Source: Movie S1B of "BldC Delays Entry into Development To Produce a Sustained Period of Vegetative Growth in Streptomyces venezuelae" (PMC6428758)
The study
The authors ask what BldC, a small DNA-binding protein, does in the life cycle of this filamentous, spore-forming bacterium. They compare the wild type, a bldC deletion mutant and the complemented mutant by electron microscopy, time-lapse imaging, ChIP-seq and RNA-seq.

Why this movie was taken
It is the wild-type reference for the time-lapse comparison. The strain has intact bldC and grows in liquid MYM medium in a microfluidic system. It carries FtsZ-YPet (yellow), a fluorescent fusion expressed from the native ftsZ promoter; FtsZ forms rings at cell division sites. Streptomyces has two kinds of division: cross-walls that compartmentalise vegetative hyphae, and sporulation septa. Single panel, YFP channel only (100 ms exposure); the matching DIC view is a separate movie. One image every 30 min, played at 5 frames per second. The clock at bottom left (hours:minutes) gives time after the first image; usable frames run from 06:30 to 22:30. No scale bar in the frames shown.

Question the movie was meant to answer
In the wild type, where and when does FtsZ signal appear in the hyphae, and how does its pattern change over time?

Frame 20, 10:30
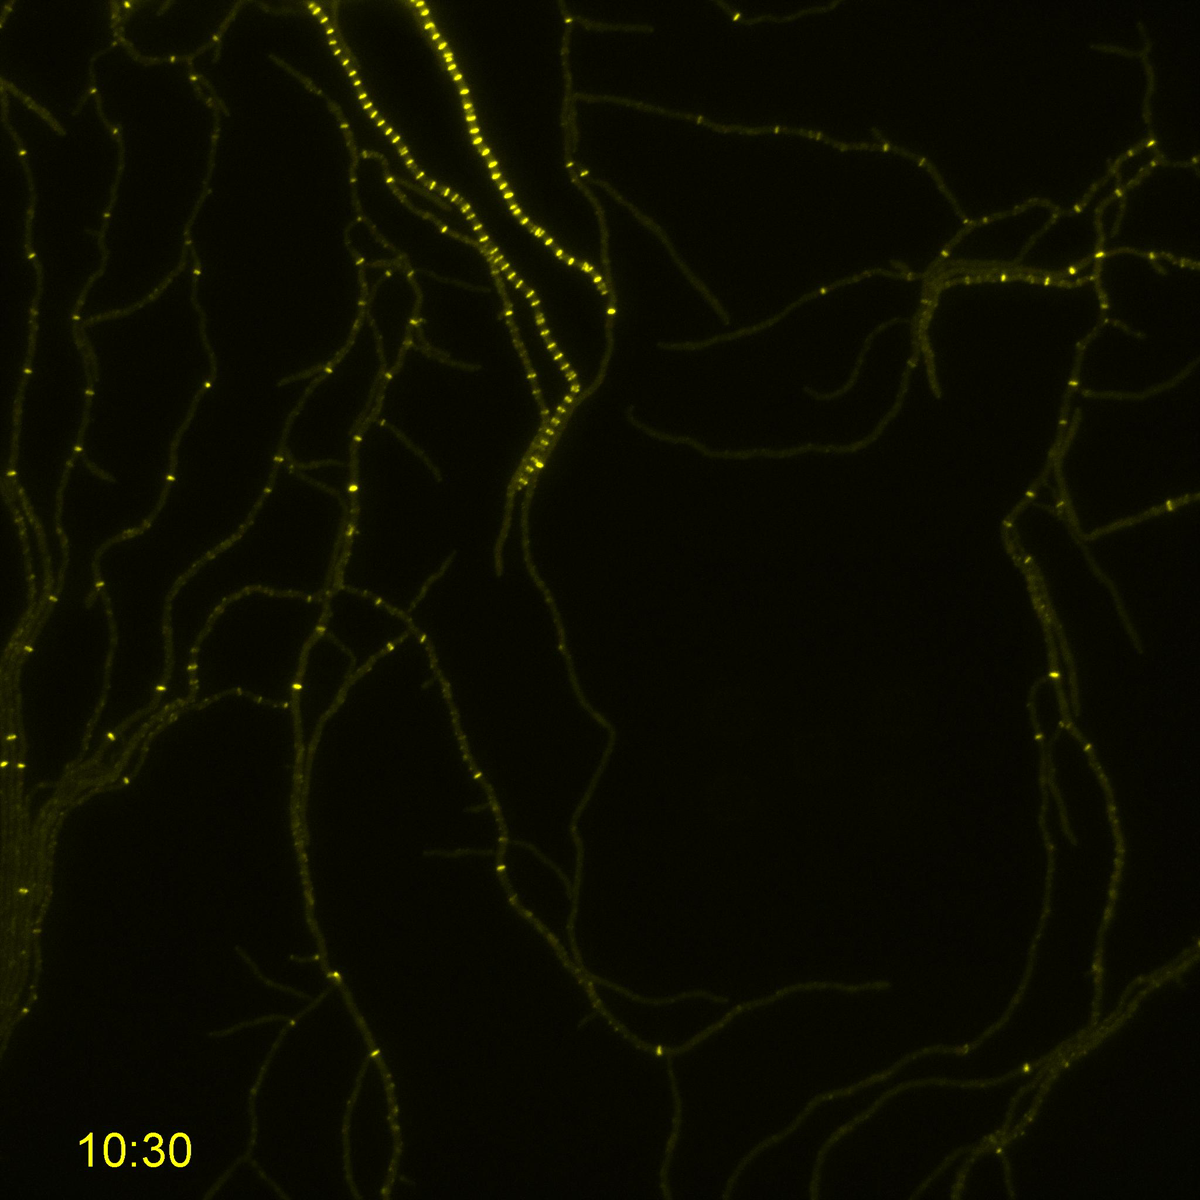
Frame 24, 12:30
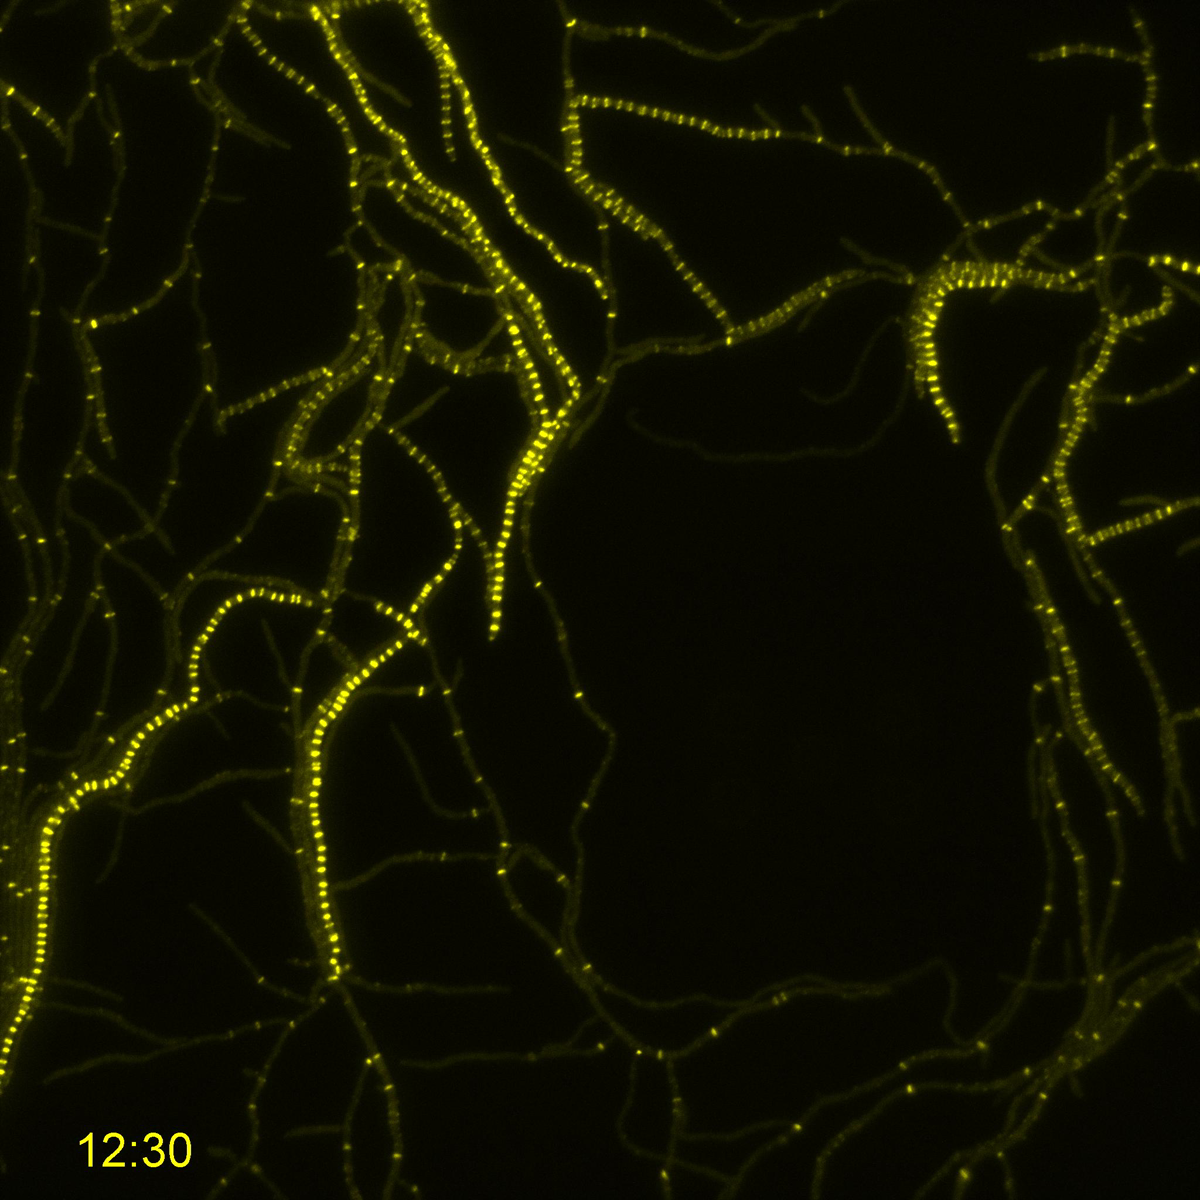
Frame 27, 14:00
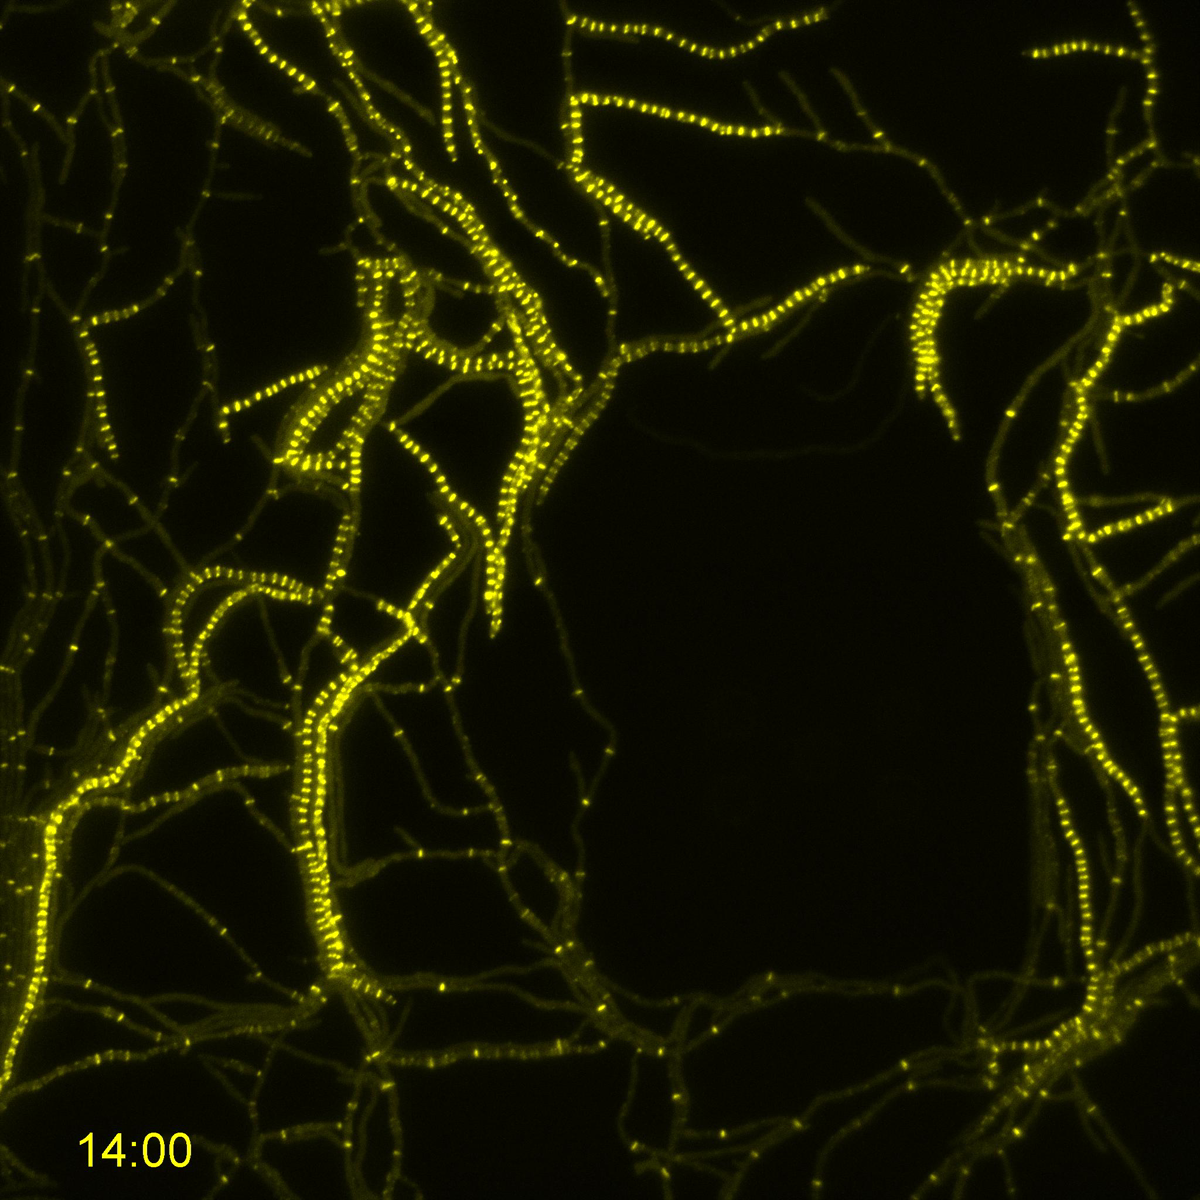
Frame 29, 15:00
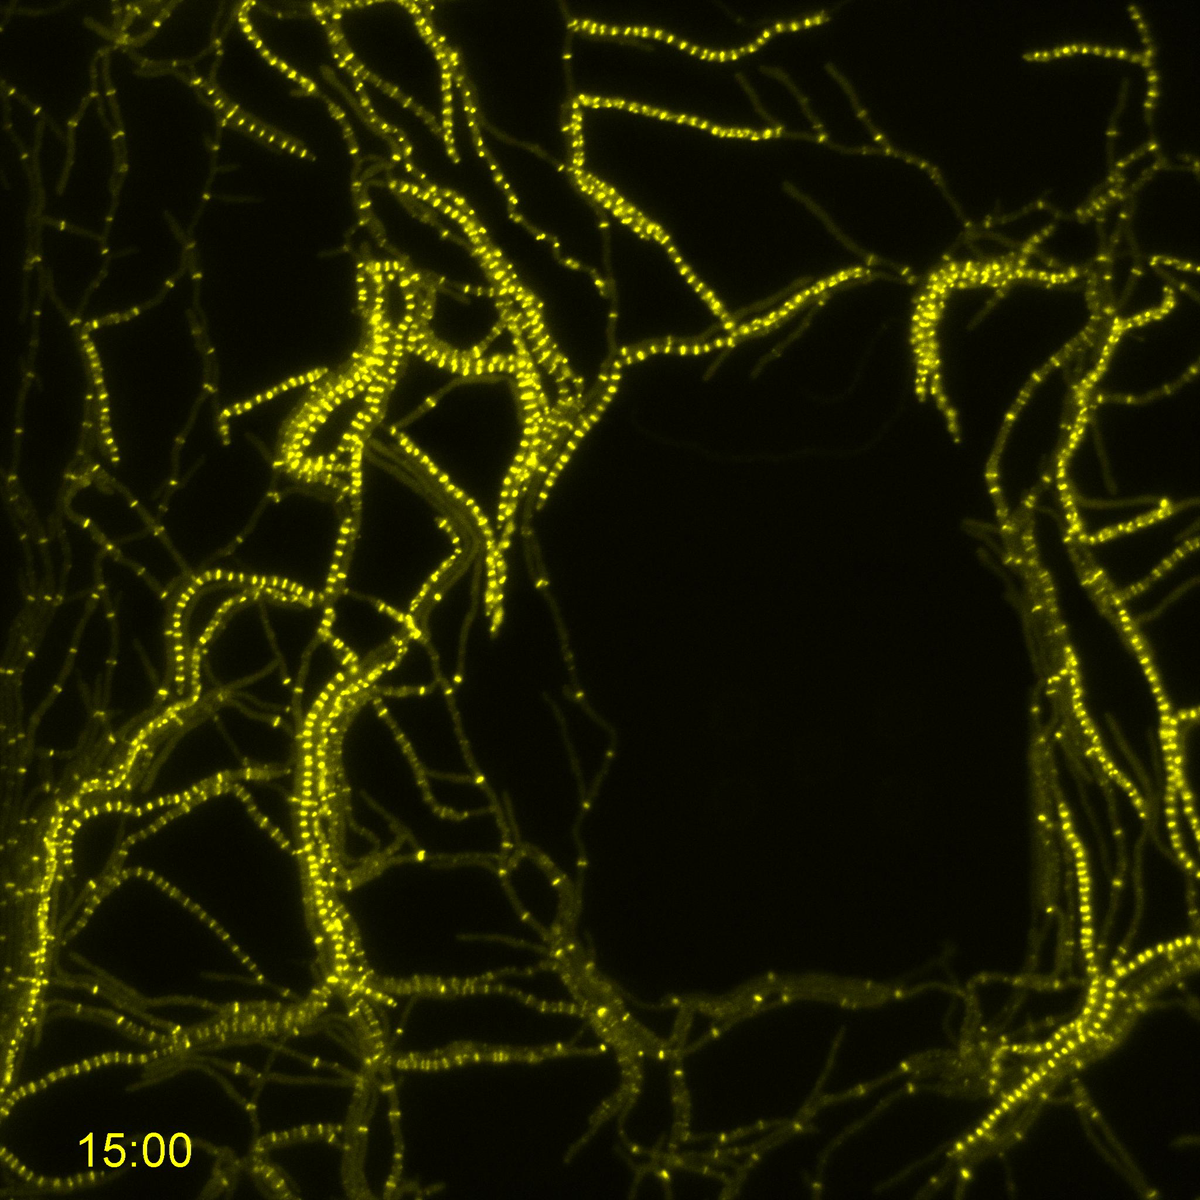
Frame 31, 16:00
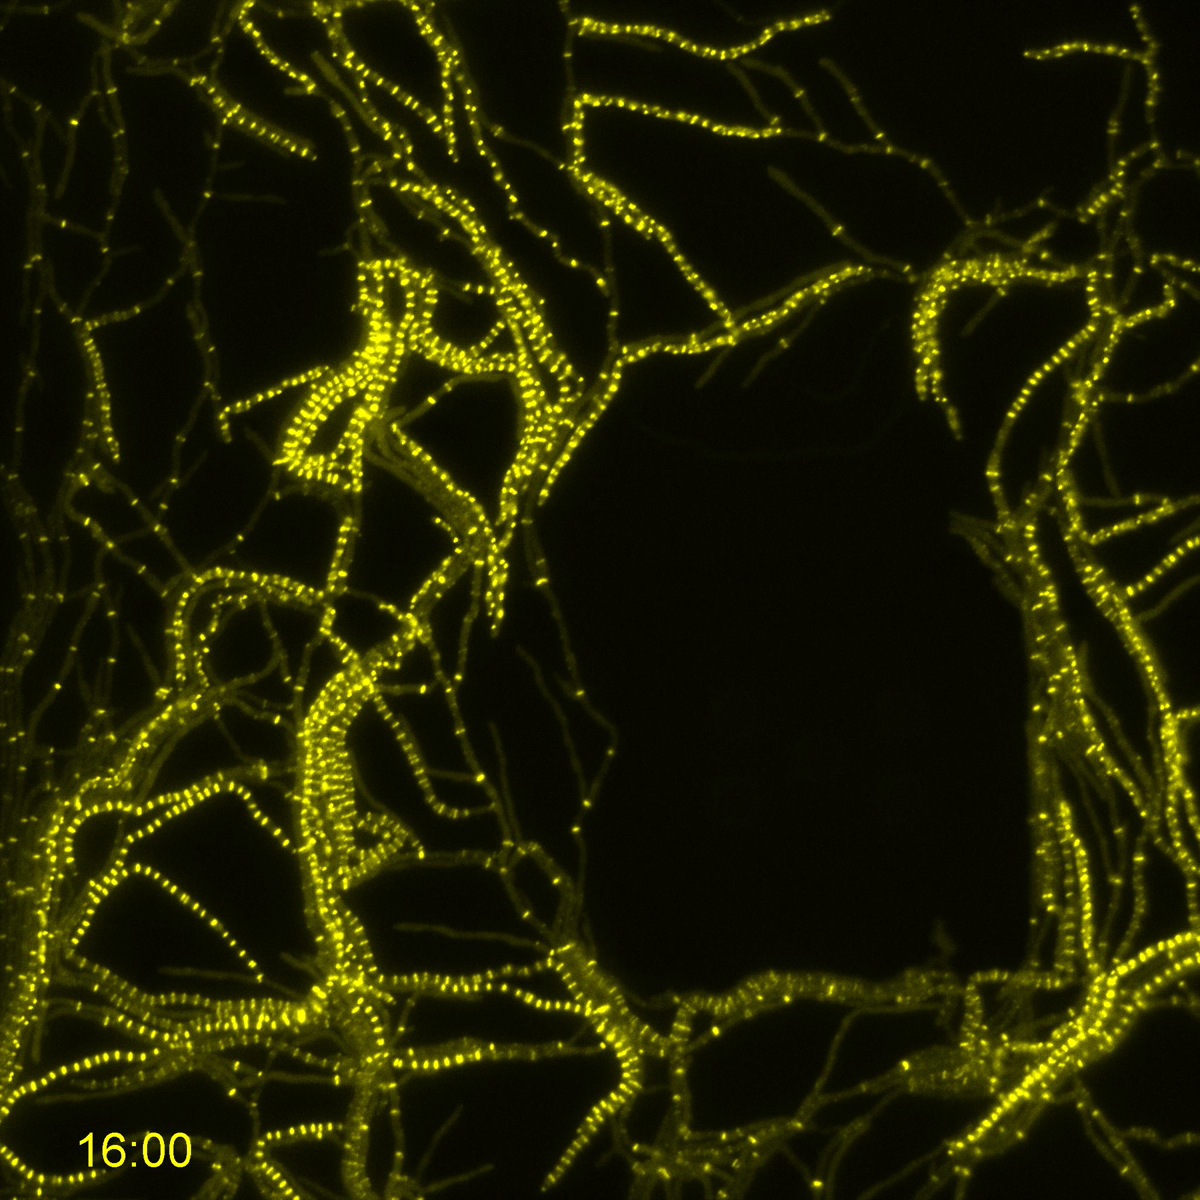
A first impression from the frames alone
Sporulation ladders end abruptly and the neighbouring stretch stays unswitched for hours. Seen: dense ladders stop at a point along a filament path, while the continuation keeps only diffuse FtsZ-YPet and solitary bands. The contrast lasts many hours, although both sides share the medium and touch. Established: vegetative cross-walls divide hyphae into connected compartments. Inference: commitment may be made per compartment, with cross-walls blocking spread of the developmental state, perhaps after their channels close. At the first ladders, crossing of two separate hyphae could mimic a boundary, so each case needs tracing.

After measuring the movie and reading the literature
Sporulation ladders often end at earlier division bands
In five hand-traced bacterial filaments, seven of seven clean ends of a spore-forming stretch lay next to a single division band that had appeared hours earlier, although the first reader's main example was two different filaments touching.

Streptomyces venezuelae grows as branching filaments divided by occasional cross-walls. Later, some stretches fill with a ladder of FtsZ rings and become spore chains. The first reader saw ladders stop abruptly beside stretches that stayed unswitched, and guessed that commitment is made per compartment with the cross-wall blocking spread.

What cannot be tested comes first: there is no wall stain, no bleaching experiment and no strain without cross-walls here. Whether the bands are finished walls, and whether they block anything, is inference.

The headline example fails. The slender hypha grew in alone from the top edge; the ladder hyphae came later from the upper left and stopped against it or ran along it (YFP a check, DIC). It is a different filament and keeps only solitary bands.

The second example holds. The long upper hypha is one filament in DIC. Its tip-side half fills with a ladder from about 11:30; the other half keeps solitary bands to 22:30. Mean signal at 14:30 is 170 against 39, and the edge lies at a band that appeared at 10:00.

I traced more. Seven of seven clean permanent edges, on five hyphae in two movies, lie within 9 px of a band seen 1.5-4 h earlier. Three neighbouring pairs switched at different times at earlier bands. Over all breakpoints, 13 of 17 fell within 10 px of an earlier band, against 4.2 for shifted bands (p < 0.0002); 9 of 13 and 13 of 21 at other thresholds.

Several results speak against a simple rule. Four of 17 breakpoints are timing steps inside ladders, far from any band. Three other ladder ends had no matching band and were excluded as overlaps by eye; with one doubtful edge they would make 7 of 11. Some early bands lie inside stretches that switched together. The vegetative side also brightens modestly. Only one ladder, in hypha G, has vegetative hypha on both sides, and another hypha crosses it. Paths were hand-picked, so frequency is unknown. The bldC mutant offers no vegetative neighbour.

Best explanation: compartments bounded by earlier cross-walls switch as units in the hyphae traced. Calling the bands walls follows the source paper, whose text passages and Fig. 3 do not describe ladder ends.

The idea is largely known. The SepX paper reports ladders in the tip compartment and Z-rings spreading when cross-walls are missing. What remains is the timed match of ladder ends to individual earlier bands.

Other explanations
1. Two different hyphae at each boundary. Shown for the first reader's headline example, 97% there. Excluded by DIC only for A. J, S2, T and U were traced in YFP alone; G has a crossing hypha. For the curated set as a whole: 12%.
2. Age or position gradient with no role for the wall. For: A is tip-side. Against: edges sit at bands, and G is intercalary (one case). 13% as full explanation; age may still choose which compartment switches.
3. The edge band is merely the first ring of the ladder. Against: it precedes the ladder by 3 or more frames and in A outlasts most ladder rings. 5%.
4. Wall as barrier versus compartments deciding separately: cannot be separated here.
5. Display, focus, bleaching or saturation: both sides share the frame and nothing is rescaled. Under 2%.

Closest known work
PMC8748795 (SepX, Nat Commun 2022; opened by keyword passages) is nearest. Same: S. venezuelae FtsZ-YPet time-lapse; wild-type ladders form near-synchronously within the tip compartment; without cross-walls Z-rings spread through the entire mycelium; compartments proposed to promote ordered progression. What is left as new: timed match of ladder ends to individual earlier bands, staggered neighbours, and one intercalary ladder (G). Its movies were not viewed.
PMC4852455 (ParA/ParB, 2016; opened by passages). Same: FtsZ-YPet time-lapse, sporogenic compartment. Different: extension, ParA and ring timing.
PMC7541840 (abstract only): septal junctions in vegetative septa. PMC4990651 and PMC4909990 (abstracts only): cross-membranes as another barrier.

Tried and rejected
Slender hypha as continuation of the ladders: different hyphae. S1: ladder end ~265 px, early band ~248 px; looked like a neighbour's tip. E, Rt and S3: overlaps, left out of the statistics. S2 beyond ~413 px: possible overlap, not counted as clean. S2 as a ladder with two vegetative flanks: withdrawn, one flank is ~20 px long and joins a laddering trunk. First kymograph of A doubled its boundary band through a path detour; fixed. Paths were chosen by hand from visible late boundaries, so the shift test measures alignment, not frequency, and the breakpoints are not fully independent. Diffusion and channel closure: not measurable. Scripts of checks failed and gave no data.

